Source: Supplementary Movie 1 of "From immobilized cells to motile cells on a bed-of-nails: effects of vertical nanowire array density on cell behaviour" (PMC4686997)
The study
The authors culture L929 mouse fibroblasts on gallium phosphide (GaP) substrates carrying vertical nanowires about 4 µm long and 80 nm wide, at 0.1, 1 or 4 nanowires per µm², and compare migration, division and shape with cells on flat GaP and flat polystyrene.

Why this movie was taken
It is a flat control, labelled "L929 on polystyrene control"; there are no nanowires. Cells were seeded sparsely (15,000 per cm²) and filmed label-free by phase holographic microscopy (633 nm laser) in a single panel. There is no fluorescent marker: cells appear bright on a dark grey background. The green dots and lines are overlays that appear to mark the centres of tracked cells and their paths; not every cell is tracked. Images were saved every 5 min; the printed clock (hh:mm) runs from 00:00 to 20:00. Cell diameter is about 25 µm. A white scale bar is shown, but its length is not stated in the text available.

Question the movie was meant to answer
How do individual fibroblasts behave and change position over 20 h on a flat surface without nanowires?

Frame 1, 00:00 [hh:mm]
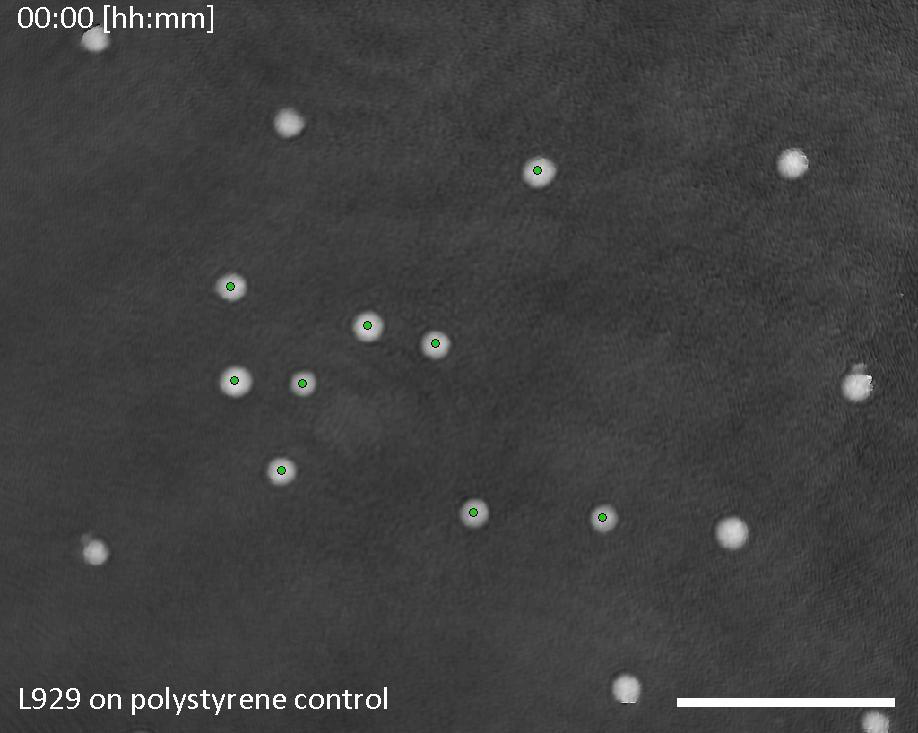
These L929 fibroblasts are still rounded, as expected of cells just settled from suspension: each is a compact, nearly circular body with no resolved lamella, leading edge or tail. Phase contrast here reports optical path (thickness times refractive index), so their uniformly high signal fits tall, unspread cells, with cortical actomyosin tension probably still outweighing adhesion. Mitotic rounding could look the same in one cell, but not plausibly in all of the roughly 17 at once. Two cells near opposite side margins carry a small bump, perhaps a bleb, debris or a first protrusion.

In fibroblasts generally, integrins bind proteins adsorbed to the plastic, actin polymerisation pushes out lamellipodia, and new adhesions let the cell flatten. Migration follows when one front dominates and myosin II retracts the rear; before dividing, cells round up again and then respread.

Nearly all the cells sit apart, so each should initially move with little contact from neighbours. Nine are tracked, with no path yet. On flat polystyrene, no nanowires can obstruct or anchor the membrane, so the next 20 h should give the baseline for spreading, migration and division. Whether each cell has attached firmly, or is viable, cannot be judged from this frame.

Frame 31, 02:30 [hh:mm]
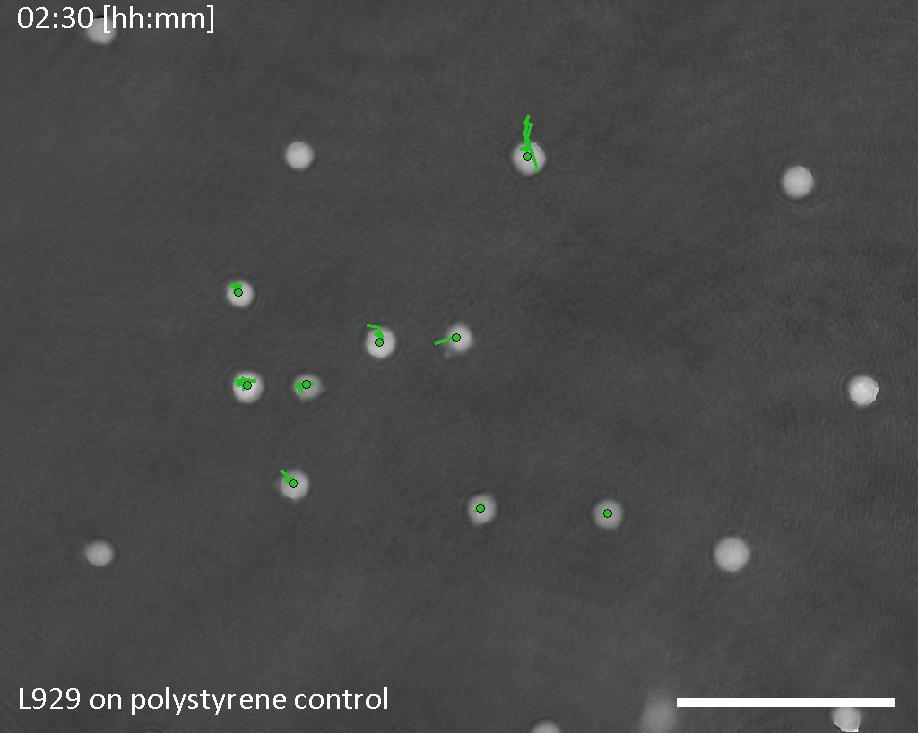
The fibroblasts are weakly attached and have not polarised: after 2.5 h nearly all remain compact, tall and round, so adhesion still rarely outweighs cortical tension. Two tracked cells nevertheless flatten and recoil already. The lower-left cell widens and dims at 00:40–00:45 and again at 01:40–01:45, to about half the phase signal of round neighbours, and rounds up after each attempt. The small cell does the same at 02:15 and is only partly recovered now. Their neighbours stay bright in the same frames, so these cells really thin; probably lamellipodia spread them until young adhesions gave way. The right cell of the central pair shows only a faint fringe that comes and goes.

Short, tangled tracks fit loosely held cells shifting in place, plus some shared drift, more than crawling. The upper tracked cell went about two diameters outward and began returning within 25 min, stayed round, then almost stopped by 01:15. It was probably pushed by fluid, then caught by new adhesions. The two early bumps vanished by 00:25, so neither became a lasting front. No division is visible.

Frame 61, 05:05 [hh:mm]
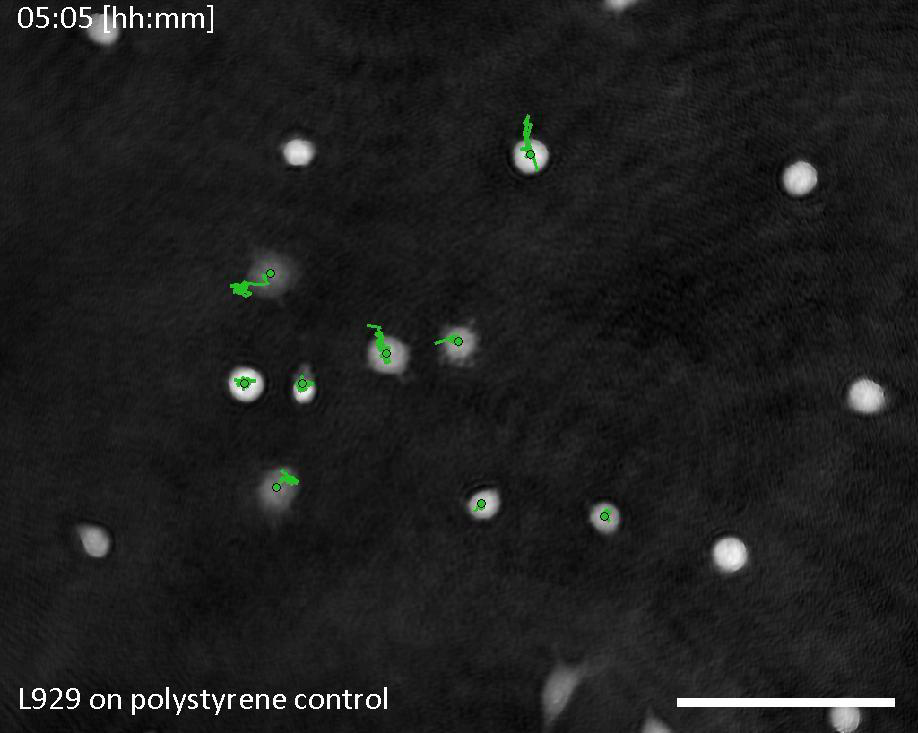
The fibroblasts are spreading more often and more widely, but still reversibly, as expected when new adhesions cannot yet hold the membrane out against cortical tension. The upper-left tracked cell flattens by 02:55, rounds up by 03:20, spreads again by 03:45, partly contracts by 04:15, then stays broad and ends about one and a half diameters away, toward the central pair. This is the first tracked displacement that looks like crawling. In the central pair, the left cell thins to about half its signal at 03:25 and again at 04:00, when it is the broadest tracked cell, and recovers both times; the right cell flattens and recoils around 04:15 and now has a ragged rim. Flattened cells are dim beside round neighbours in the same frame because they are thinner.

An untracked cell at the lower edge goes furthest: it moves into view, elongates by 03:20 and stays tapered, suggesting a lasting front-rear axis. The lower-left tracked cell, after several more failed attempts, stays spread from about 04:20. The upper tracked cell and several others remain round. Differences in adhesion strength, recovery after detachment or viability could explain this. No division is visible.

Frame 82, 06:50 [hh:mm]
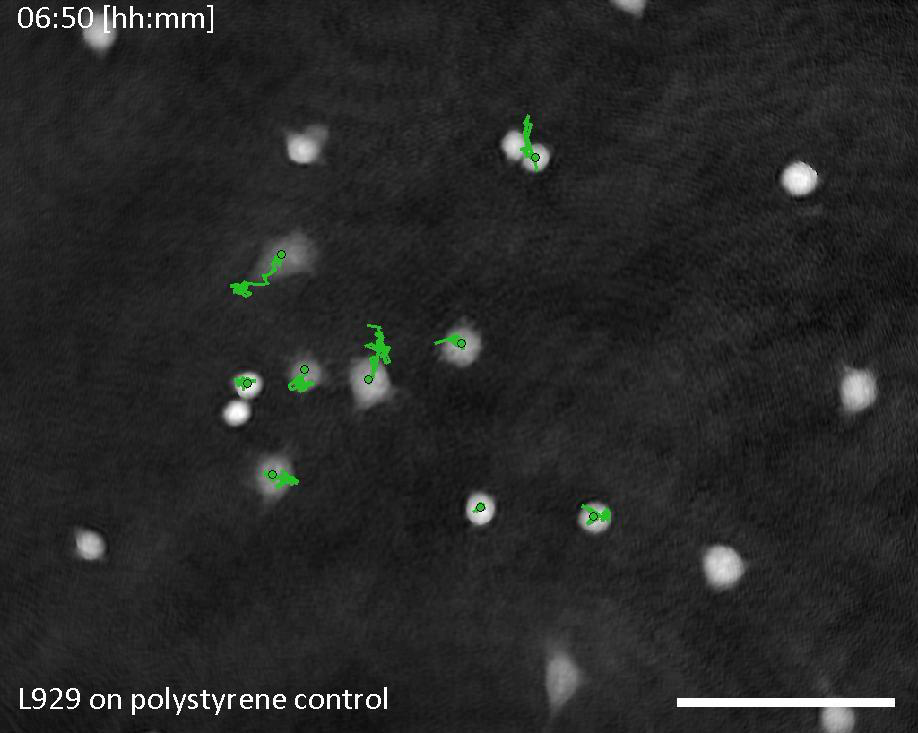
Two fibroblasts divide, the first divisions in this movie. The upper tracked cell elongates at 06:15 along the axis on which its daughters later lie, as in anaphase, and is two bodies by 06:20. The tracked round cell left of the small cell is still single at 06:30, paired at 06:35 and visibly separated by 06:40. An actomyosin ring probably drives this cleavage, which takes only 5–10 min. The daughters are smaller, round and not yet respread; each track follows only one. Poor viability therefore does not explain why these two mothers stayed round, as I suggested earlier. Mitosis rarely lasts six hours, so they probably entered it with almost no spreading beforehand; the upper one showed only a faint fringe near 03:40.

The upper-left cell now holds a polarised shape, broad in front and tapered behind, though its advance slows after 05:40. The left cell of the central pair flattens by 05:25, rounds by 05:40, then respreads, becoming angular as it moves toward the lower edge. Its adhesion is still reversible, but increasingly supports displacement.

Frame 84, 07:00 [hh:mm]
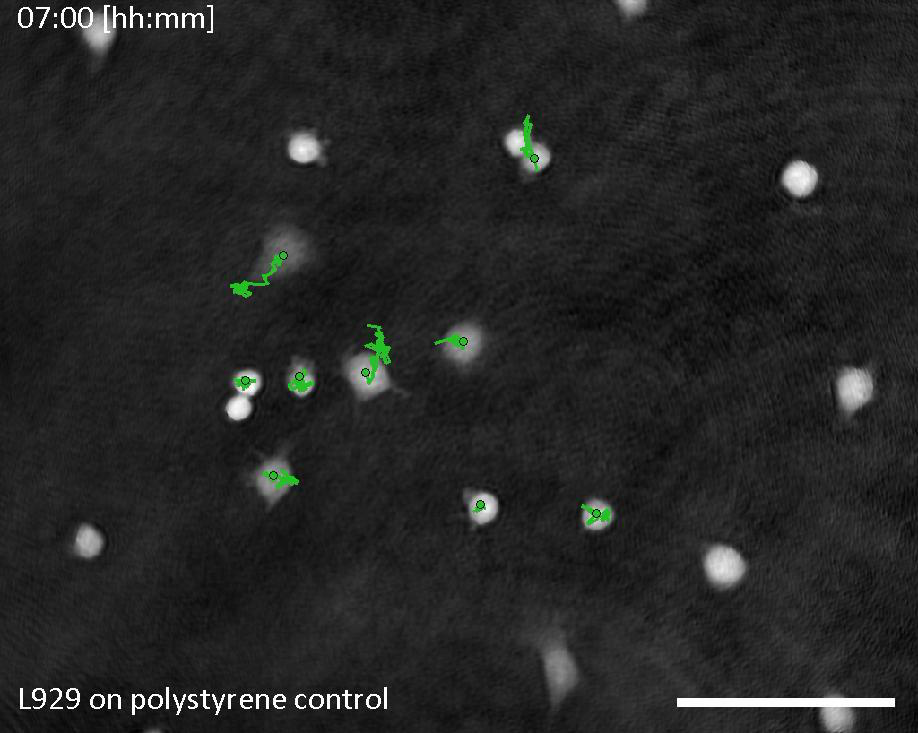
The fibroblasts are still switching between spreading and contraction within minutes, so cortical tension can still overcome young adhesions. The small tracked cell beside the left daughter pair, flat and dim at 06:50, pulls in by 06:55 and is compact and bright by 07:00, while its centre returns toward its starting cluster. The untracked cell above the upper-left migrant similarly loses its broad lobe and rounds up, leaving ragged projections. Failed adhesions followed by myosin-driven contraction would explain both, although mitotic rounding cannot yet be excluded.

The left cell of the central pair backs up, reversing part of its move toward the lower edge, while a thin process lengthens behind it. This is probably a retraction fibre held by a surviving adhesion, though it could be a new protrusion. The lower-left tracked cell extends fine spikes. The round cell at lower centre, smooth at 06:50, again forms a small bump, as it has on changing sides for over two hours, so it is either blebbing or probing without holding any front. Both daughter pairs stay close and mostly round; a faint fringe under the upper tracked daughter may be early respreading.

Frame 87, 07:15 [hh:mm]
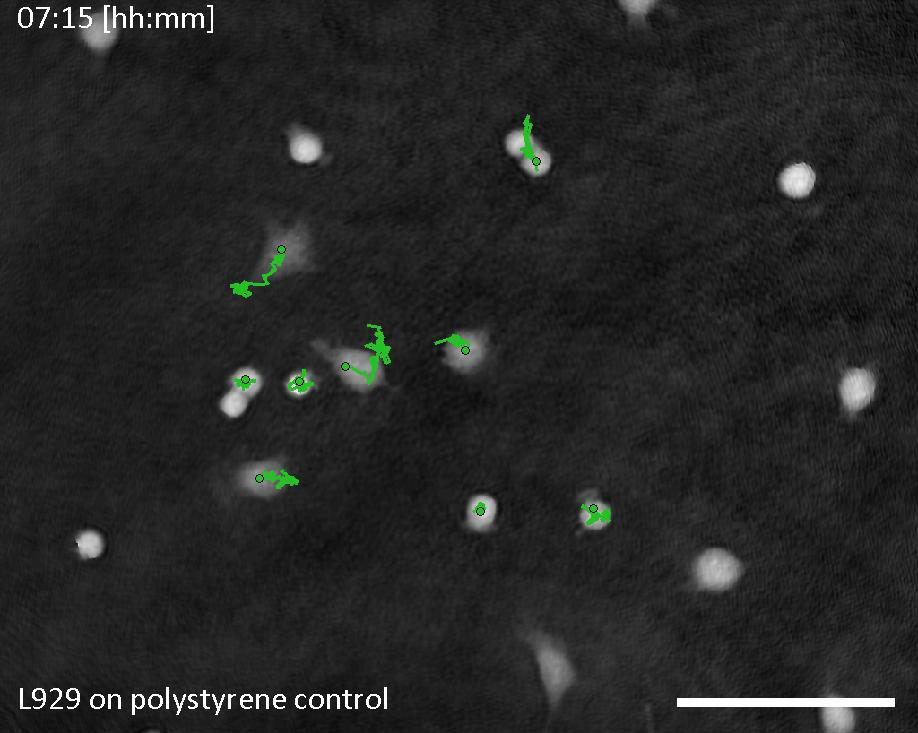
Two fibroblasts now turn spreading into directed movement. The left cell of the central pair slides toward the small cell and, by 07:10, pushes out a lobe on that side that is a longer, broad-based protrusion by 07:15. Its earlier thin process fades at the opposite side, which supports a retraction fibre marking the new rear. Actin polymerisation probably drives the new front, although this cell has reversed before. The lower-left tracked cell trades its spikes for a flatter, elongated body reaching away from its old track, so its centre moves about half a cell diameter.

Other protrusions do not last. The lower-centre cell's bump appears on the opposite side by 07:05 and then largely disappears, favouring blebbing or weak adhesion over a stable front. The untracked cell above the upper-left migrant sends lobes to different sides, making mitotic rounding less likely there, whereas the small tracked cell stays compact and its state remains unresolved. Both daughter pairs remain close and rounded, and no new division is visible.

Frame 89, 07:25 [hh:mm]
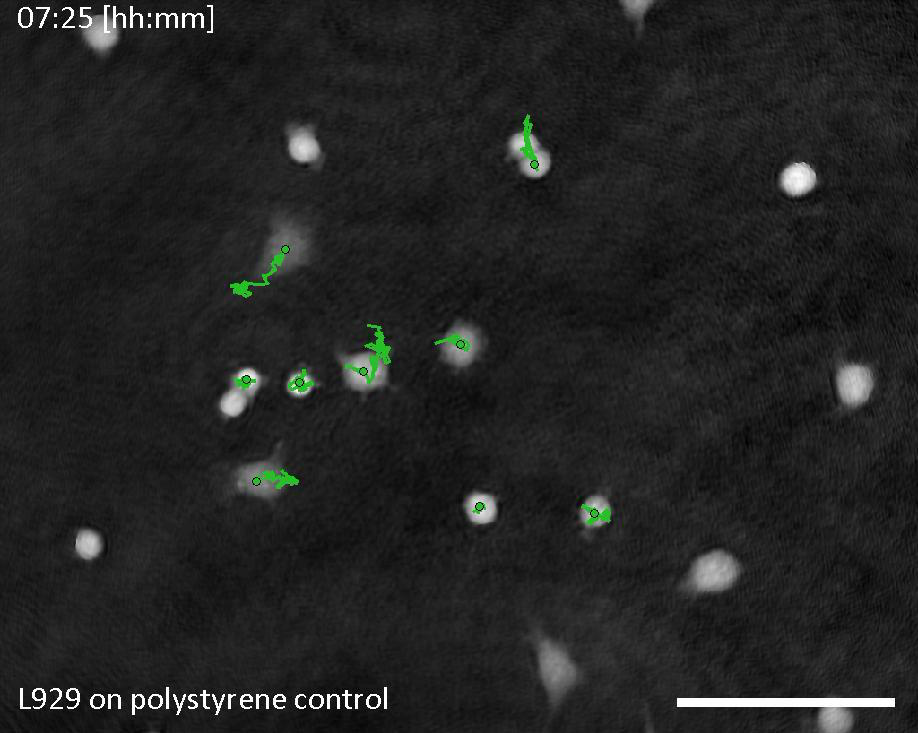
The left cell of the central pair loses its new front. By 07:20 the broad protrusion toward the small cell has largely pulled in, and by 07:25 only a pointed corner remains. The body becomes rounder and brighter, so thicker, and its centre moves back about half a cell diameter along its own track. Most likely the front's young adhesions gave way and actomyosin contraction drew the lobe in faster than actin could extend it. My earlier reading of directed movement was therefore premature for this cell. A short projection on its opposite side suggests that some attachment survives there.

The lower-left tracked cell instead stays flat and roughly in place while extending a thin process from its upper side, probably probing a new direction. The upper-left migrant also stays broad, with almost no net advance, so holding a spread shape does not by itself produce travel. The tracked cell beyond the lower-centre one withdraws its upper bump. Both daughter pairs remain close and rounded, with no new division visible.

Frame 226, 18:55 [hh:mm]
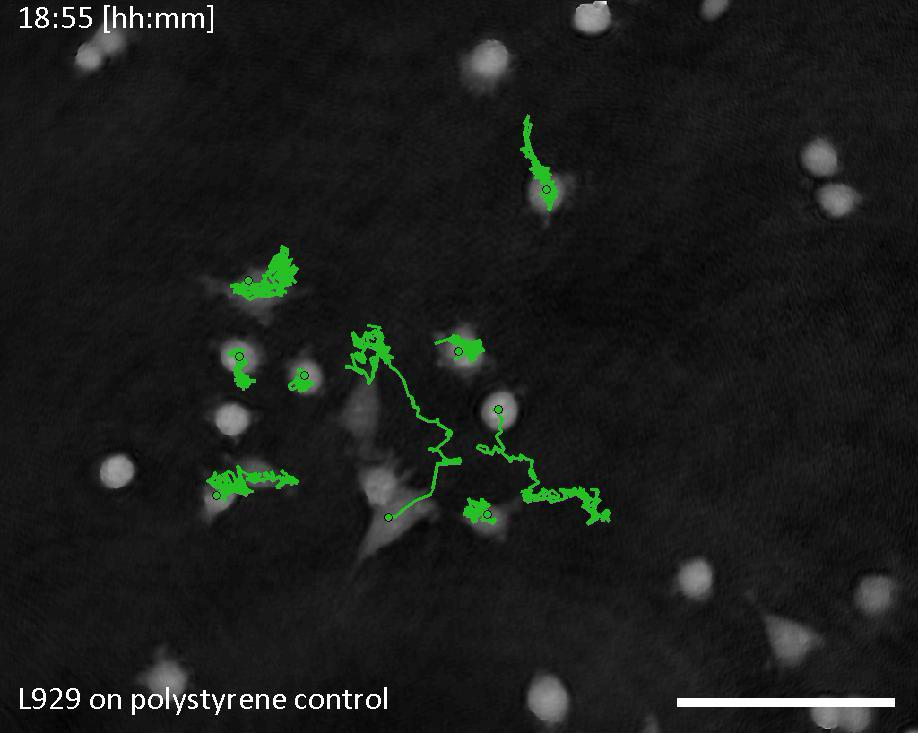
The fibroblasts keep dividing through these 11.5 h, and a few daughters and undivided cells migrate. Round mothers elongate and split within 5–10 min: two untracked right-hand cells at 09:45–09:55, the left cell of the central pair at 10:50, the untracked upper-right cell at 12:05, one at the upper-left margin at 14:45, the lower-left tracked cell near 17:10 and the lower-centre one at 17:35. Visible cells rise from about 20 to nearly 30.

The right cell of the central pair rounds up and splits into two lobes at 15:30, but they draw together and are one body from 16:05 on. Its furrow probably regressed, although stacked daughters are possible without a nuclear marker; on polystyrene, L929 rarely become multinuclear (PMC4282547).

After the central division one daughter stays, while the tracked one leaves from about 15:45, spreading and lengthening to travel some five diameters. At 18:25–18:30 it overlaps an untracked cell and the path marker probably jumps to that tapered cell. The cell beyond the lower-centre one covers about five diameters, then rounds at 18:15. The upper-left migrant returns almost to its start. Most others stay local.

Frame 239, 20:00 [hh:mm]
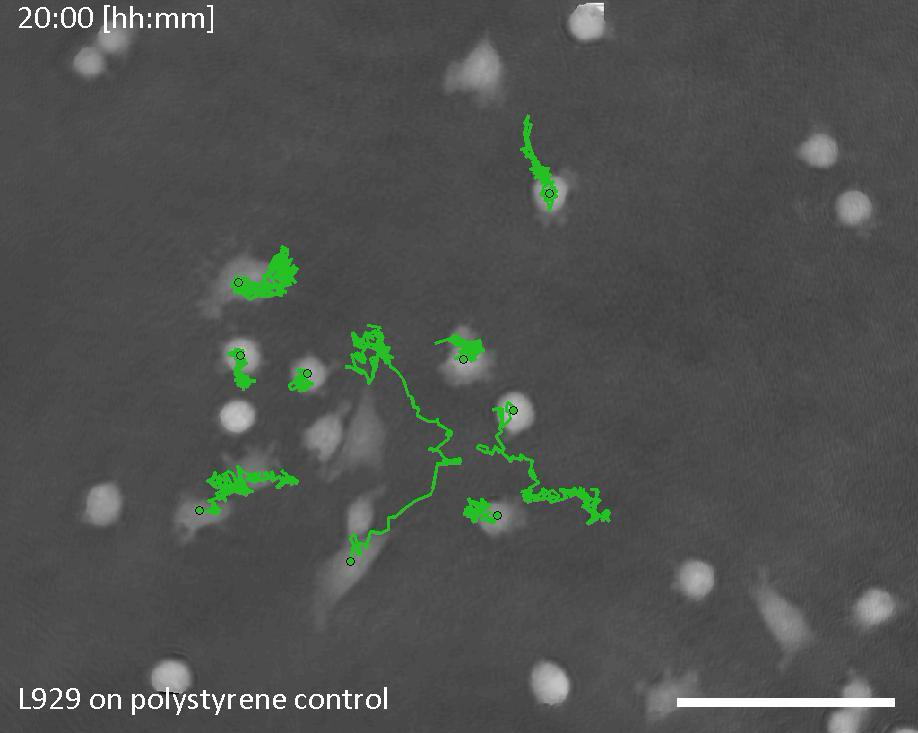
The fibroblasts are still cycling between spreading and contraction after 20 h, and those in contact pull apart within minutes. Three cells pressed together at 18:55 now separate. The rounded one, probably the tracked daughter from the original central pair that lost its marker, climbs off the tapered cell between 19:05 and 19:15, reaches the flat cell above, probably its sister, and spreads beside it by 19:25. The body left on the tapered cell is probably the lower-centre cell's untracked daughter, which had come into contact just before 18:55. This is therefore separation of overlapping cells, not a division.

The tapered cell, which now carries the marker, draws out a long process away from its neighbours by 19:30, recoils and steps back by 19:40, then elongates the same way again. It finishes about two diameters from its 18:55 position, so its polarity probably survived the loss of its leading process.

The spread untracked cell near the lower right compacts by 19:15 and is spindle-shaped by 19:50, whereas the top untracked cell broadens. Most other tracked cells barely relocate. On flat plastic, then, motility varies strongly between cells, with local wandering commoner than sustained migration.

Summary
Fibroblast spreading and movement depend on adhesions and actin protrusion outcompeting actomyosin contraction, and the phase signal shows the outcome as flattening (dim) or rounding (bright). Adhesion, actin and myosin activity are inferred, not imaged. All 17 or so L929 cells begin round, and nearly all are round at 02:30, although the lower-left tracked cell flattens and recoils from 00:40 and the small cell from 02:15. By 05:05 several flatten, still reversibly. Two tracked cells that had stayed round divide between 06:15 and 06:40. From 06:50 to 07:25 lobes form and collapse within 5–15 min; the left cell of the central pair builds a broad front by 07:15 and loses it by 07:25, probably because young adhesions failed. Between 09:45 and 17:35 seven more visible cells divide, including that one at 10:50, and the right cell of the pair splits at 15:30 but is one body again by 16:05. One daughter of the central division and the cell beyond the lower-centre one make runs of about five diameters, while most others wander locally. Visible cells rise to nearly 30, through division and some immigration. At 20:00 round, ragged and spindle-shaped cells coexist, so spreading and contraction never settle into one stable state.

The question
Individual fibroblasts behave very differently on the same flat surface. Of nine tracks, six end within about one diameter of their starts, although the upper-left cell wandered about two and a half diameters before returning. The lower-left track ends about three diameters away and the cell beyond the lower-centre one about five. The longest track ends over eight diameters away, but its last part is unsafe: at 18:25–18:30 the marker probably passes to an overlapping untracked cell, and up to then the net distance is about five and a half. Five of the nine tracks follow a single daughter after a division, so they describe lineages rather than single cells. Frames at 05:05, 07:00 and 07:25 show the reversible protrusions behind local wandering; 06:15–06:40, 10:50 and 17:35 show division. The movie answers the question clearly for these cells but only partly for the population, because many are untracked, early drift shifts cells together and overlaps confuse identity. It cannot show any nanowire effect alone.

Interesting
First, two cells divided at 06:15–06:40, and the untracked upper-right cell at 12:05, with almost no spreading beforehand. L929 may need little spreading to complete a cycle begun before seeding. I am confident of the divisions, less so of the cause. A cell-cycle reporter, with synchronised cells on low- and high-adhesion surfaces, would test it.

Second, the right cell of the central pair formed two lobes at 15:30 that came together by 16:05 and stayed one body to 20:00. Failed cytokinesis is likely, stacked daughters possible. Earlier work found only about 0.1% multinuclear L929 on polystyrene after 96 h, against 16% on long nanowires (PMC4282547), so such failure would be a rare event here. A nuclear and membrane label would decide it.

Third, most cells stayed round beyond 2.5 h, whereas in the companion movie on sparse nanowires most cells are flattened by about 02:25. That argues against slow recovery from detachment as the whole explanation and suggests weak adhesion to this polystyrene, although the two are separate experiments. Comparing fibronectin-coated and uncoated plastic, with unilluminated controls, would separate the causes.

